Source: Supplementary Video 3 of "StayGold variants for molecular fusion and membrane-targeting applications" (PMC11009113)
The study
The authors engineer monomeric and tandem-dimer versions of the bright, photostable green fluorescent protein StayGold and use them to tag proteins and membranes for long live-cell imaging.

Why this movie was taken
It is a fast, single-plane companion to a slower volumetric recording of condensin I, a complex involved in chromosome assembly and segregation. The cells are live human HCT116 cells (genome-edited clone #897), filmed after release from cell cycle arrest. CAP-H, a condensin I subunit, is tagged at its endogenous gene with td5oxStayGold (green, 488 nm excitation). DNA is stained with the far-red live dye SiR-DNA (637 nm excitation, displayed in red). The two channels are merged in one panel showing a field of many cells. Imaging is by spinning-disk confocal microscopy at one z position, one frame per second, for 30 min; the printed clock is min:s. No drug treatment is stated during filming. No scale bar is visible in the frames.

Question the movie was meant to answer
Where is CAP-H relative to the DNA in each cell, and does its distribution change over time, and if so when and how quickly?

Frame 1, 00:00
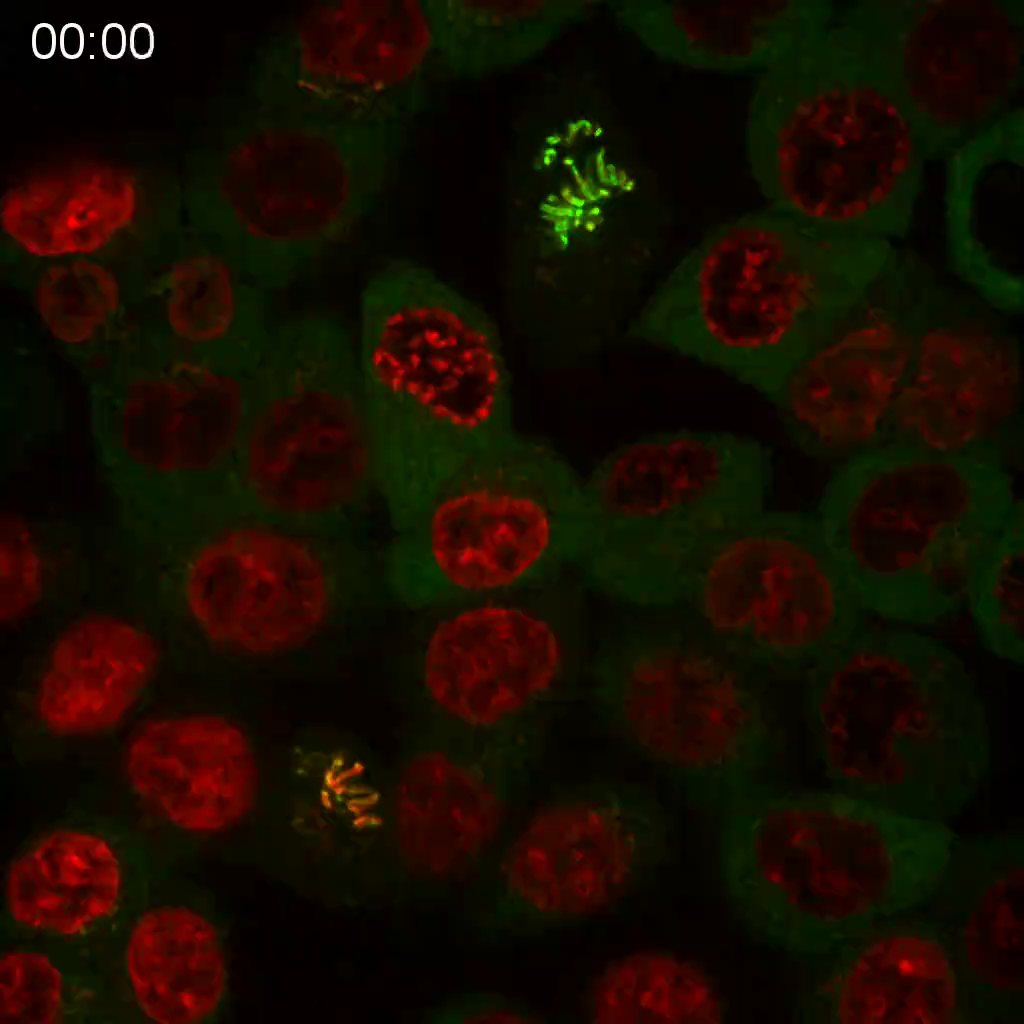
These HCT116 cells, released from arrest, carry their chromosomes through mitosis with the help of condensin I, an ATP-driven ring complex that loops DNA and so compacts and stiffens each chromatid. CAP-H is its kleisin subunit, bridging the SMC2 and SMC4 heads, so the tag should report where the complex is. In other work, condensin I stays in the cytoplasm until nuclear envelope breakdown, while nuclear condensin II begins compaction in prophase. One frame per second can test how fast CAP-H reaches DNA once that barrier falls.

The field is now split between these two states. In most cells CAP-H is diffuse in the cytoplasm and largely absent from the nucleus, where SiR-DNA shows decondensed chromatin. Several cells, notably the one left of centre, have gathered their DNA into discrete clumps and threads, many against the nuclear rim, yet CAP-H remains outside; they look like prophase cells with the envelope still intact, condensing before much condensin I arrives. In two mitotic cells CAP-H instead coats rod-shaped chromosomes, in places as paired lines that are probably sister chromatid axes, while their cytoplasm is nearly dark, suggesting that much of the pool is bound. They look like prometaphase or metaphase cells, though one optical plane cannot settle the stage.

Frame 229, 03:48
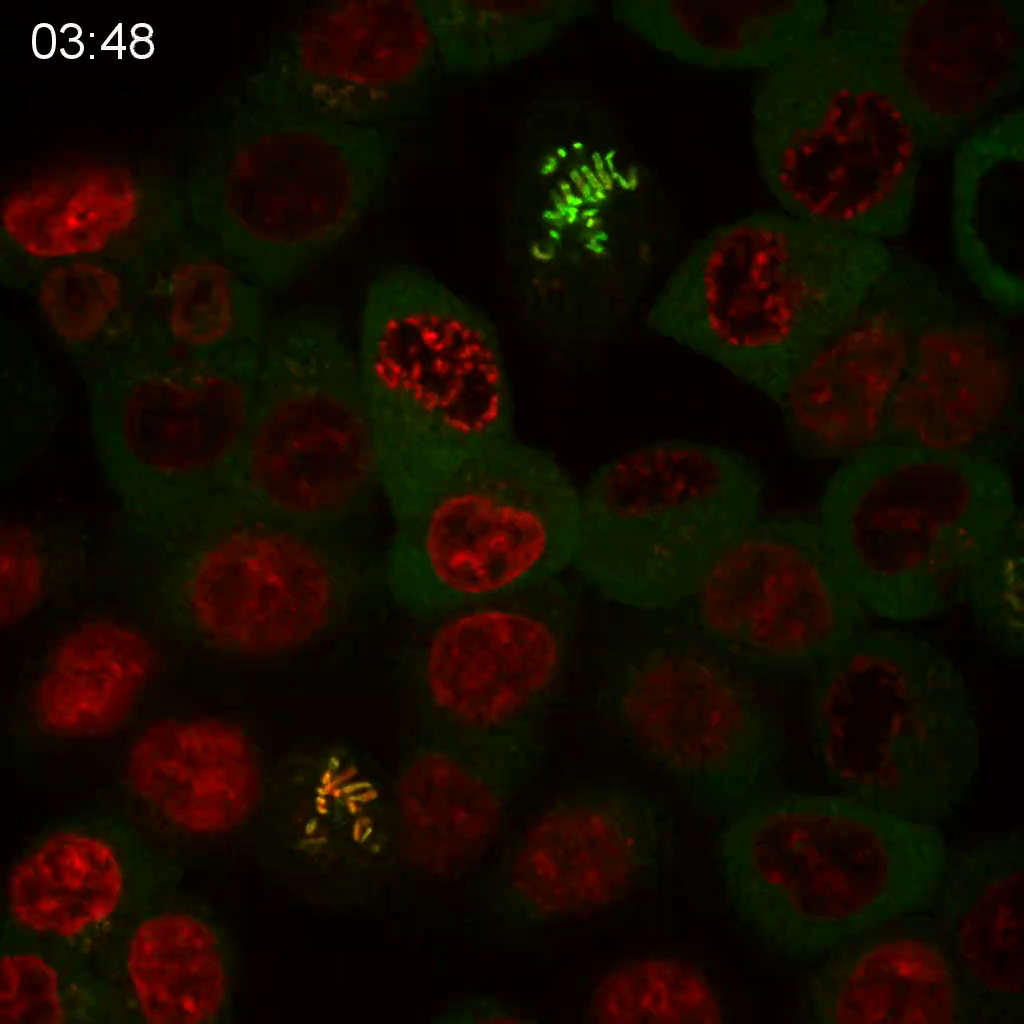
The prophase nuclei in full view keep condensing behind an envelope that still shuts condensin I out. In the cell left of centre, chromatin resolves into sharper cords along the nuclear rim while CAP-H stays cytoplasmic, so nearly four minutes of compaction pass with little condensin I, consistent with condensin II doing the early work. The upper-right nucleus gains a deep notch, perhaps where centrosomal microtubules and dynein press on or pull the envelope.

One cell, cut off by the right edge, crosses the barrier first. Its clumped threads lack CAP-H at 02:00, gain it from about 03:00, and by 03:48 carry more of it than their own cytoplasm, which has dimmed by about a third. No other nucleus changes in this way, so this is probably the first loading after envelope breakdown, although only a slice of the cell is in view.

In both mitotic cells, chromosomes shift and reorient, probably under spindle forces, yet CAP-H stays on them. Clearer paired lines in the lower cell support sister chromatid axes, and neither cell has begun anaphase.

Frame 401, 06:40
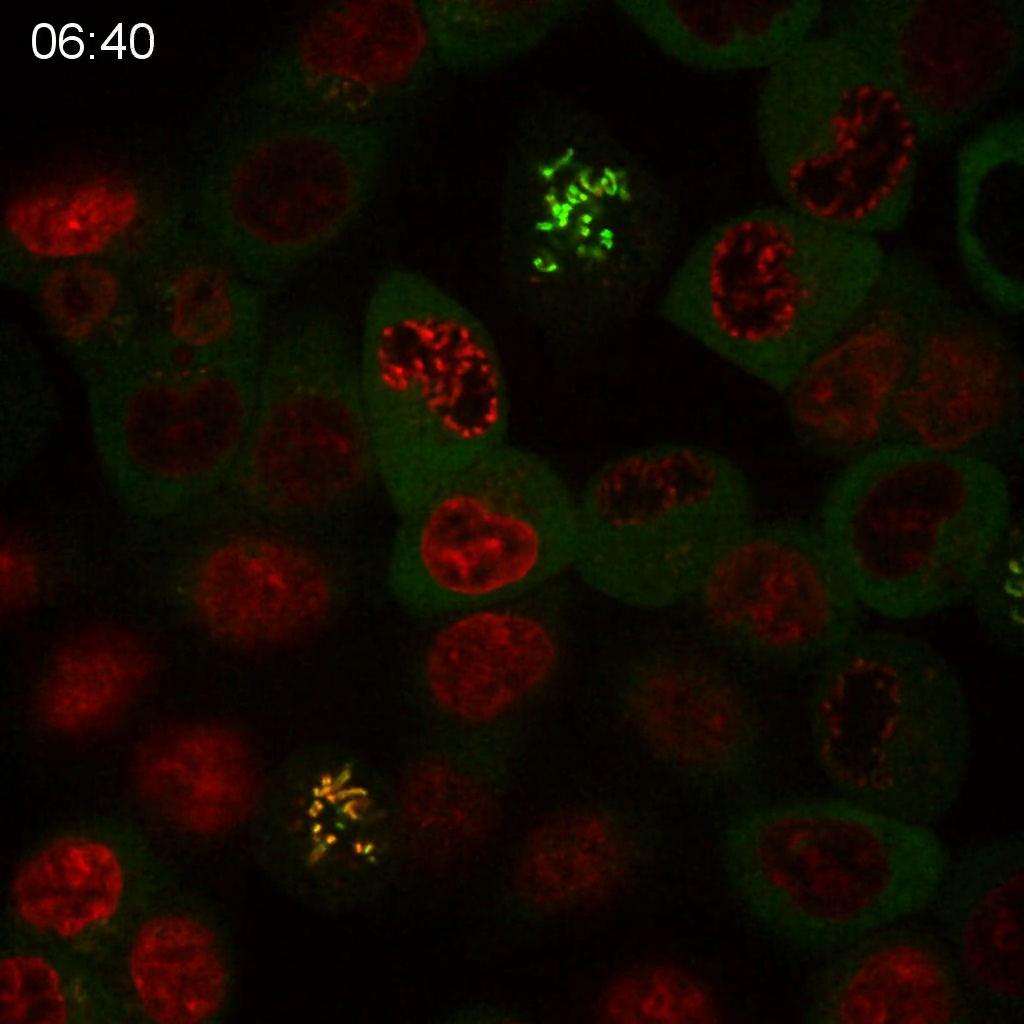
The prophase cells are moving closer to envelope breakdown, and one of them may be starting to leak. In the cell left of centre, chromatin has drawn into finer, better separated threads lining the rim, and the nucleus now has a cleft in its side. The upper-right nucleus has deepened its notch into a bean shape. Such clefts fit dynein and centrosomal microtubules indenting the envelope, though neither is labelled here. CAP-H fills the cytoplasm up to these indentations, yet the spaces between chromosomes stay almost empty, so the deformed envelope still excludes it. Two nuclei to the right also sharpen into beaded threads. In the one right of the field's centre, CAP-H on and between the threads rises slightly from about 05:20, though it remains far below the cytoplasmic level.

In both mitotic cells, CAP-H stays on chromosomes while they rearrange: the upper cell's neat row of rods becomes a looser array of curved and ring-like profiles, probably through tilting and movement across the optical plane. The right-edge cell goes on loading: CAP-H on its threads rises by about half again as its cytoplasm dims, so accumulation there lasts minutes. No anaphase is visible.

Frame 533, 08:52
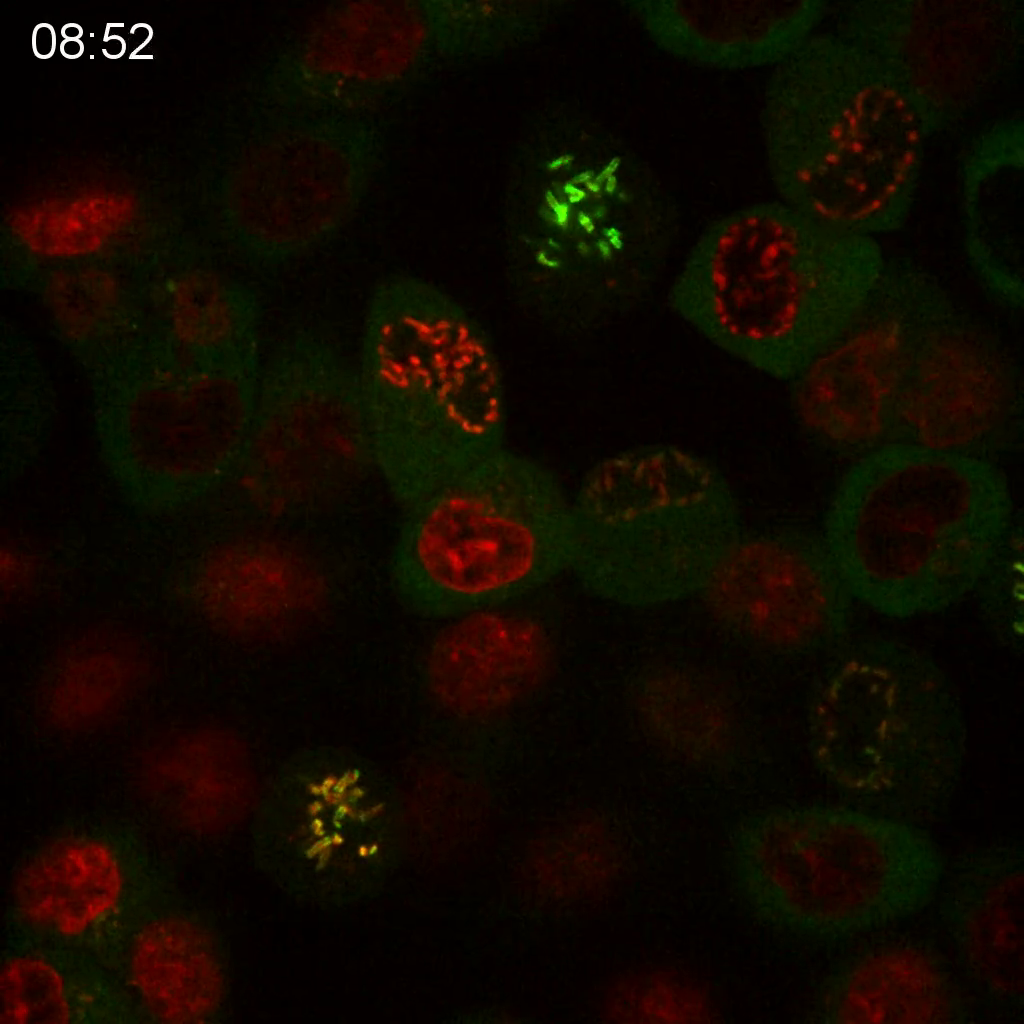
Condensin I is now entering the nuclei of fully visible cells and reaching their chromosomes. In the cell right of the field's centre and the cell low on the right side, CAP-H on the threads climbs together from about 06:40 and has nearly doubled by 08:52, with no clear order between them. The cell left of centre and the bean-shaped upper-right nucleus show a gain that becomes clear after about 08:00. A neighbouring prophase nucleus still excludes CAP-H, so fading SiR-DNA cannot explain the change.

The likely trigger is envelope breakdown, or an earlier loss of its permeability barrier. The spaces between threads report this directly: CAP-H there holds less than about a third of the cytoplasmic level at 06:40 and roughly half to two-thirds by 08:52, while interphase nuclei and the excluded prophase nucleus stay nearly empty. Out-of-focus light may add a little, but the rise suggests a barrier that opens over minutes rather than at once. The threads still line the former nuclear rim, so loading begins before the chromosomes gather centrally.

The two established mitotic cells keep CAP-H on rearranging chromosomes, without anaphase.

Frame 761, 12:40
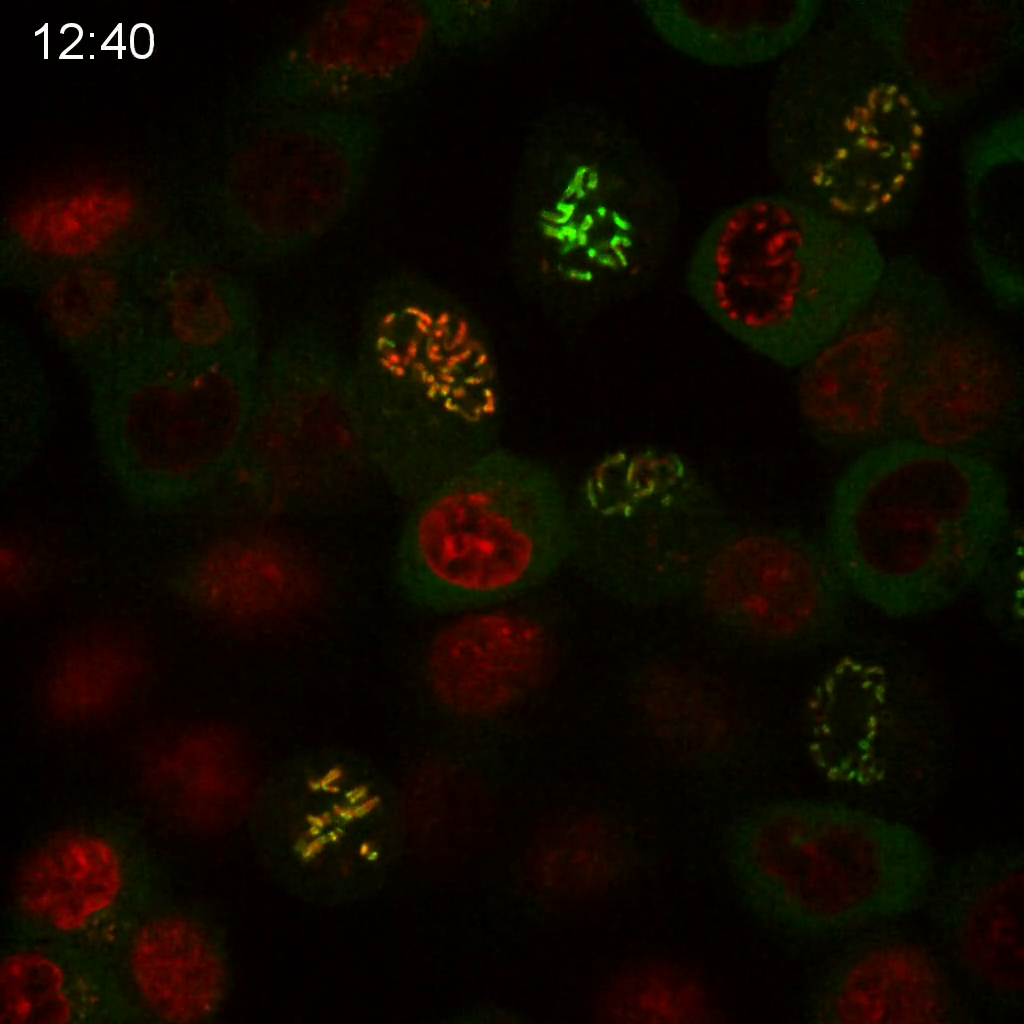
Condensin I is moving from cytoplasm to chromosomes in four fully visible cells. In the cell left of centre and the formerly bean-shaped upper-right nucleus, CAP-H on the threads more than doubles, becoming a clear coat by about 10:48–11:24 and still strengthening at 12:40, while their cytoplasm dims. A neighbouring prophase cell keeps bright cytoplasm and bare threads, so bleaching alone cannot explain the loss; a limited pool is probably being captured by DNA.

In all four cells, the spaces between chromosomes reach the cytoplasmic CAP-H level by about 10:00–11:00, yet the threads keep gaining afterwards. Entry can therefore limit only the early phase. Binding probably sets the later pace, perhaps through mitotic phosphorylation: in frog egg extracts, phosphomimetic changes in the CAP-H N-terminal tail speed loading (PMC9797191).

In the cell left of centre, one end of the chromosome mass gains CAP-H first, perhaps where the envelope opened. The cell right of centre draws its chromosomes into a smaller cluster, probably through spindle capture, while the lower-right cell keeps a hollow ring. In the lower established mitotic cell, most coated chromosomes now lie in a band with a few apart, probably congression. Neither established cell enters anaphase.

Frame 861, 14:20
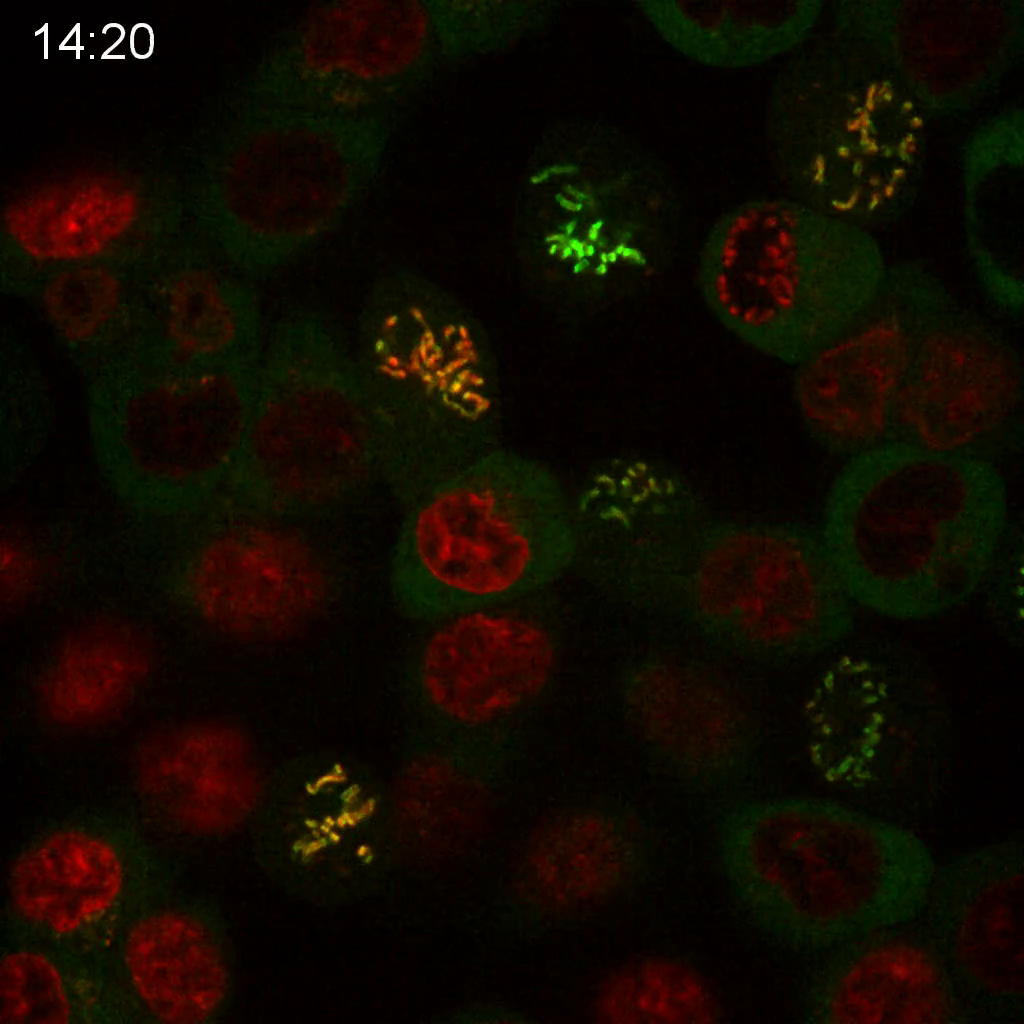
The newly loaded cells are moving from condensin I capture into prometaphase rearrangement. In the cell left of centre, CAP-H rises further relative to SiR-DNA as its chromosomes draw into thicker, more crowded rods on one side of a remaining hollow. In the topmost-right cell, the beaded ring gives way to longer coated rods, some projecting inward. Condensin I probably shortens and stiffens these chromatids while microtubules begin pulling on them. The small cluster right of centre loosens into curved segments, and the lower-right cell keeps its ring in shorter pieces. Interphase nuclei sharpen across the field, so a focus shift may contribute to these changes in outline.

The neighbouring prophase cell still excludes CAP-H, both from its rim-lining, well-condensed chromosomes and from the spaces between them, so compaction alone does not trigger loading.

In the upper established mitotic cell, most coated chromosomes gather toward one side, leaving a few paired-line chromosomes apart, which may be congression in progress. Neither established cell enters anaphase.

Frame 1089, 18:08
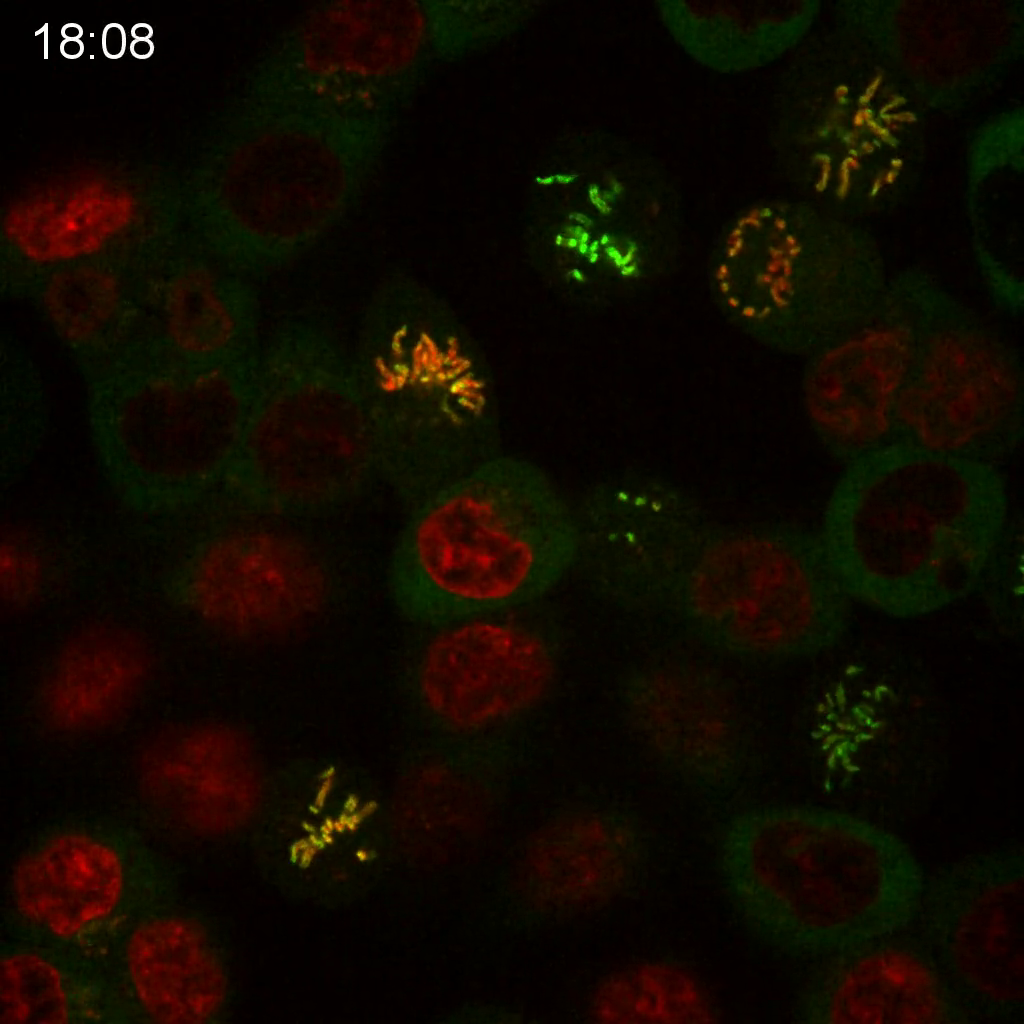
The last clear prophase holdout, in the upper right, now captures condensin I, so all the fully visible nuclei I followed through prophase have loaded it. From about 15:00 CAP-H rises faintly between and on its chromosomes; the coating is obvious by 16:16–16:52 and covers most of them by 18:08, when the nuclear space matches its dimmed cytoplasm. This parallel rise points again to a barrier opening over minutes. Chromosomes along the outer rim coat before the inner cluster on the side facing the cell body. The cell's long, already condensed wait strengthens the case that access through a failing envelope, perhaps with mitotic phosphorylation, is the switch.

Cells that loaded earlier are reorganising. In the lower-right and topmost-right cells, hollow rings become rosettes of outward-pointing rods, probably because microtubules gather centromeres inward while chromokinesins push arms outward. The cell left of centre forms a similar fan. The small cluster right of centre dwindles to a few spots, most likely because its chromosomes leave this plane, not because CAP-H unloads. The two established mitotic cells still show no anaphase.

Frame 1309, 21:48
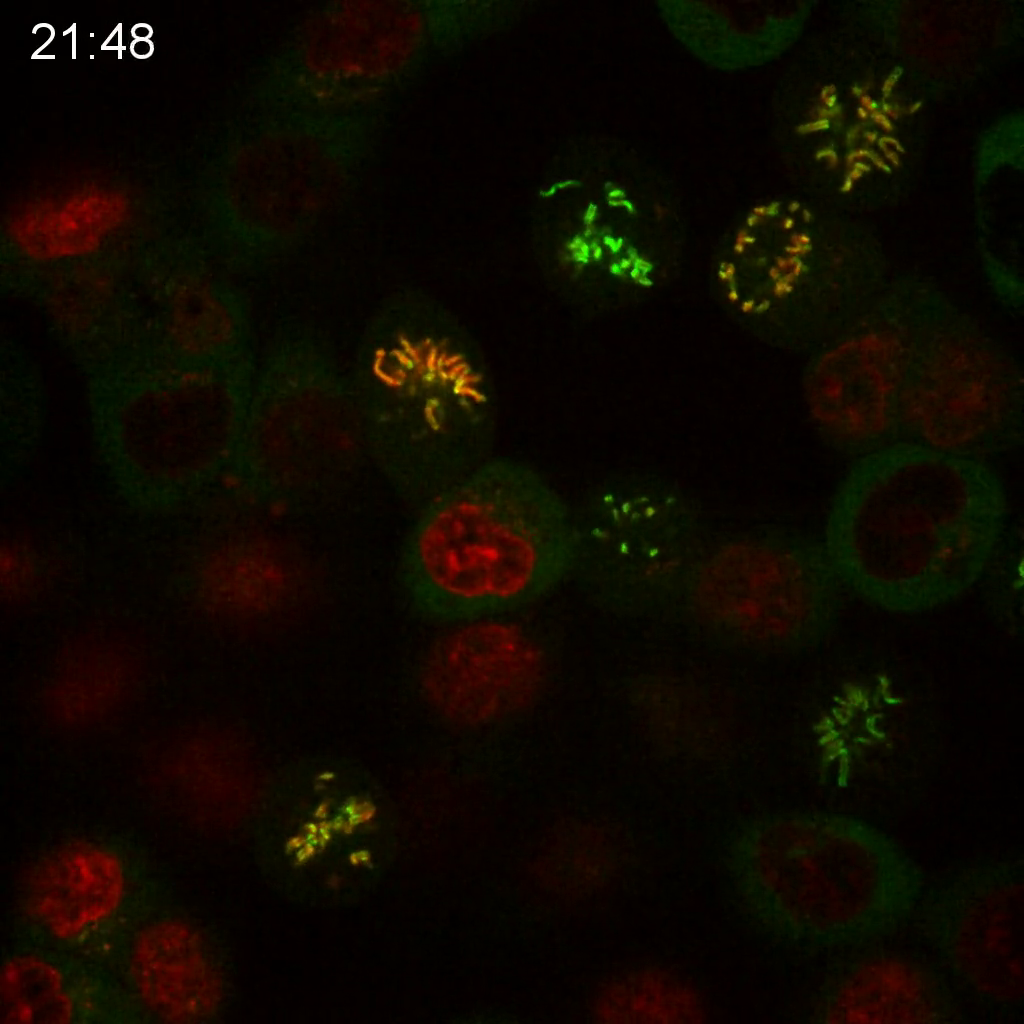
Condensin I keeps accumulating on the upper-right cell's chromosomes, while the other mitotic cells continue sorting theirs. CAP-H around this ring rises by nearly half from 18:08 while its SiR-DNA hardly changes, so the gain is real loading rather than dye loss. SiR-DNA fades in several interphase nuclei, which also blur and are probably drifting out of focus. The chromosomes still surround a hollow nearly seven minutes after CAP-H first rose, so binding outpaces spindle-driven rearrangement.

The small cluster right of centre regains CAP-H spots, from about five to ten, supporting chromosome movement through the plane rather than unloading. In the cell left of centre, rods line up side by side in an arc with one left apart, probably early congression.

Both established mitotic cells keep a few CAP-H-coated chromosomes away from the main group after nearly 22 minutes. Unattached kinetochores could be sustaining the spindle checkpoint and delaying anaphase, though neither is labelled.

